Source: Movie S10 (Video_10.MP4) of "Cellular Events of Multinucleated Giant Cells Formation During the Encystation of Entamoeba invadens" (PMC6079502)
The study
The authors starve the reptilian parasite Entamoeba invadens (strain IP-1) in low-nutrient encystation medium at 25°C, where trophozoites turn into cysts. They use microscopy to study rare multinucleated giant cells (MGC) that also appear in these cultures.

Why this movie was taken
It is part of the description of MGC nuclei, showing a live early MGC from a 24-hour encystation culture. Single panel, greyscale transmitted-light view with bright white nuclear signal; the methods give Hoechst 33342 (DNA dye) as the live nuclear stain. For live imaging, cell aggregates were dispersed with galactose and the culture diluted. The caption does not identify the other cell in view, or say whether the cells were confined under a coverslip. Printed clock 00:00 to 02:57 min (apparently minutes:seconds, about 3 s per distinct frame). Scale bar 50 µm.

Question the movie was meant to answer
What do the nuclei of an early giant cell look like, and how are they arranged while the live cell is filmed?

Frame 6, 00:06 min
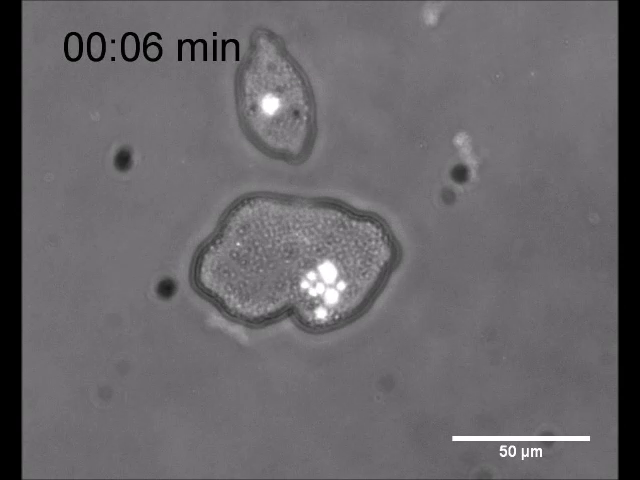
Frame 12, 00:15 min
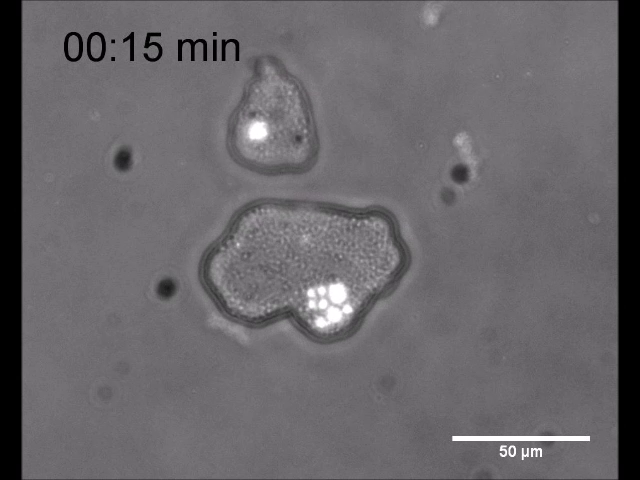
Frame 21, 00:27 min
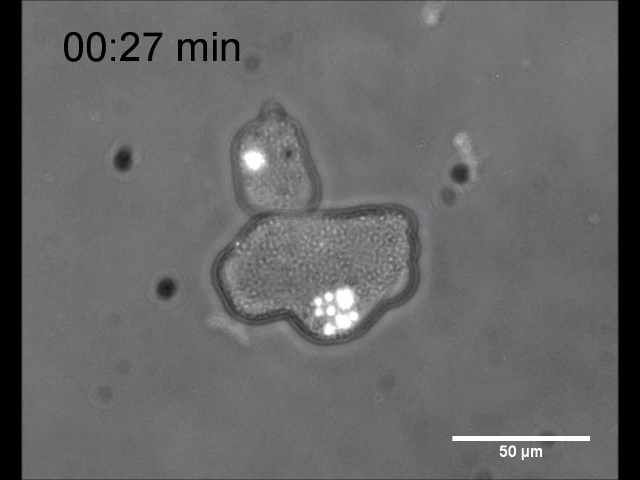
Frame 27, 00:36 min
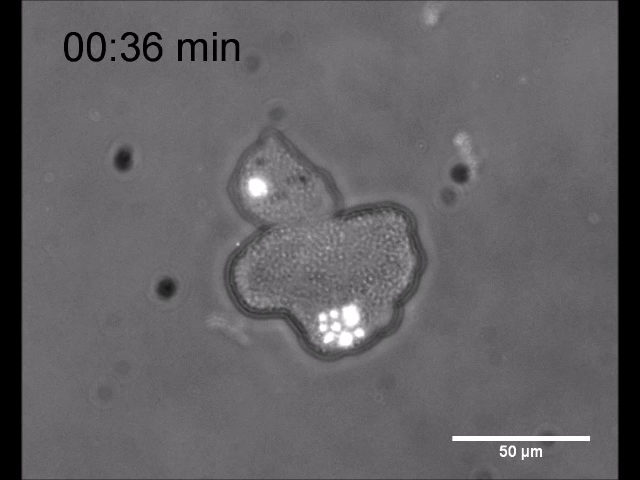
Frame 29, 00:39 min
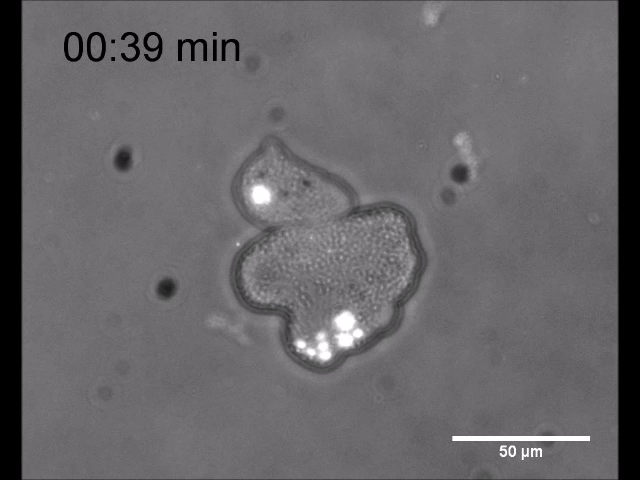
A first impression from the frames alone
Four equal small nuclei stay together as a tetrad for nearly the whole film, including through a disruptive surge. Seen: four similar small nuclei already form a roughly 2 x 2 block at 00:03. They are strung out by the 00:39 surge and compact again by 00:42. From about 01:33 to 02:57 they keep a diamond arrangement while translating and turning. The large nucleus and another small one change neighbours in the same cell. Known: a mature E. invadens cyst has four nuclei. Inference: the tetrad may be sister nuclei from two divisions, still flexibly linked or embedded in one gel patch, as if a cyst-like nuclear programme ran inside an unwalled giant cell. It could also be the nuclear set contributed by one fusion partner. Regrouping after the surge fits a flexible link, but converging flow against the margin would also do this.

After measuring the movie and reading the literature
Four nuclei travel and roll as one
In the one young Entamoeba giant cell filmed, four small nuclei keep almost fixed distances from one another for the last 78 seconds and turn together through about 126 degrees while the cytoplasm measured nearby turns about 30, though what holds and turns them, and whether they are sisters, is untested.

The claim rests on one tetrad in one cell. Three tests it needs could not be run: lineage marking, a label for links or actin, and group counts over many giant cells. None of the five other movies opened has a resolvable quartet.

An early giant cell of Entamoeba invadens carries eight nuclei: one large, one medium and six small. The first reader said that four of the small ones stay together. That is largely right, with three corrections. The four are similar rather than equal (78-114 px), and a fifth beside them is only slightly bigger (131 px). The surge is not continuous evidence: frames are 3 s apart, five small nuclei are strung out at 00:39, and four are together at 00:42 with one alone. Order and size suggest the same four, but a swap cannot be excluded. And the group stayed drawn out, longest spacing 8-9.6 um, until about 01:30, deforming more than the cytoplasm.

The late stretch is the solid part. From 01:39 to 02:57 the six distances vary by 0.14-0.22 um (SD) while the long axis turns about 126 degrees. The reader's refuting test was that granules move identically. Texture 15-45 px away, on the interior side, follows in translation (r 0.93 and 0.79) but turns only about 30 degrees; synthetic 8-degree turns were recovered to within 0.2. So the group turns more than the measured cytoplasm. Against a simple rigid body: step-by-step rotations do not correlate positively (r -0.46), and per-step shear is 0.037 for the tetrad against 0.024 for texture, partly localisation error. Flow next to the membrane was not measured and may supply the turning.

Cohesion is not sibling recognition. The medium nucleus and two small ones also stay grouped from frame 53, and arbitrary quartets in the 72-hour Movie S12 keep 2.65-2.85 of 3 neighbours. Stickiness or crowding may be enough.

The source paper, the nearest known work, already points at this tetrad: Fig 7B is this cell with an arrowhead on the four. It reports clusters of small nuclei, a fourfold rise in number and half-genome small nuclei, and compares this with the four-nucleus cyst, whose nuclei hold a quarter genome. In the parts read it does not track the group; nor do the passages read in two other papers.

What is left as new is modest: in one cell, the spacing and turning of four small nuclei. Cause and kinship are untested.

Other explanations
(1) Passive carriage in gelled rear cytoplasm or rolling by unmeasured shear near the membrane. For: translation follows granules, r 0.79-0.93; near-wall flow was not sampled. Against: measured texture turns about four times less; the tetrad's spacings stay constant. About 30%. (2) Non-specific clumping of any nuclei. For: the medium nucleus and two small ones also stay grouped from frame 53, their small-small spacing 5.09 +/- 0.33 um; quartets persist in S12. Against: the large nucleus and the fifth small one change neighbours in the same cell. About 50%; compatible with a coherent packet. (3) Four nuclei contributed by one fusion partner. For: giant cells form by fusion (source paper). Against: no fusion is seen in this film. About 30%, overlaps with siblings. (4) Cyst-like nuclear programme. For: four nuclei, and the authors draw the parallel. Against: giant-cell nuclei hold half and cyst nuclei a quarter of the trophozoite genome. About 15%. (5) Member swap at the surge (one 3-s gap, 15 ways to choose 4 of 6). About 25%. (6) Image artefact. Duplicates removed; the small pair in the other group does not roll persistently (positions). Under 3%.

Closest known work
Nearest: PMC6079502 (source, opened): same cell and same four nuclei in Fig 7B, fourfold nuclear increase, parallel with cysts; what differs is that it gives no tracking. Left as new: the measured spacing and the turning relative to nearby texture, in one cell. PMC10543420 (review, opened at keyword passages): large nuclei plus collections of tiny nuclei in early giant cells, uneven distribution at cytofission; no tetrad persistence. PMC2500184 (opened at keyword passages): E. invadens trophozoites hold about 40-fold more DNA than each cyst nucleus and cysts are quadrinucleate; no giant-cell tetrads. PMC4726151 and PMC7379229: search abstracts only, regulators of multinucleation or development, no nuclear tracking in the abstract.

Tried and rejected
First spot linking failed, redone; its frame-6 value is a mislink. First texture-flow run used a faulty mask and gave no blocks; redone with line-of-sight masking and synthetic rotation control. A static-debris control for block matching was weak (score 0.50 against 0.46 for the runner-up), so the synthetic control was used instead. First Movie S12 tracking lost all nuclei; rigid registration replaced it, which favours persistence, though only matched nuclei were scored. Equality of the four was weakened by areas. Giant-cell area segmentation failed, so nuclei per cell size was not tested. The text cites S7 for nuclei in cytofission while the supplement list says S9; Video_7 is the stained one.

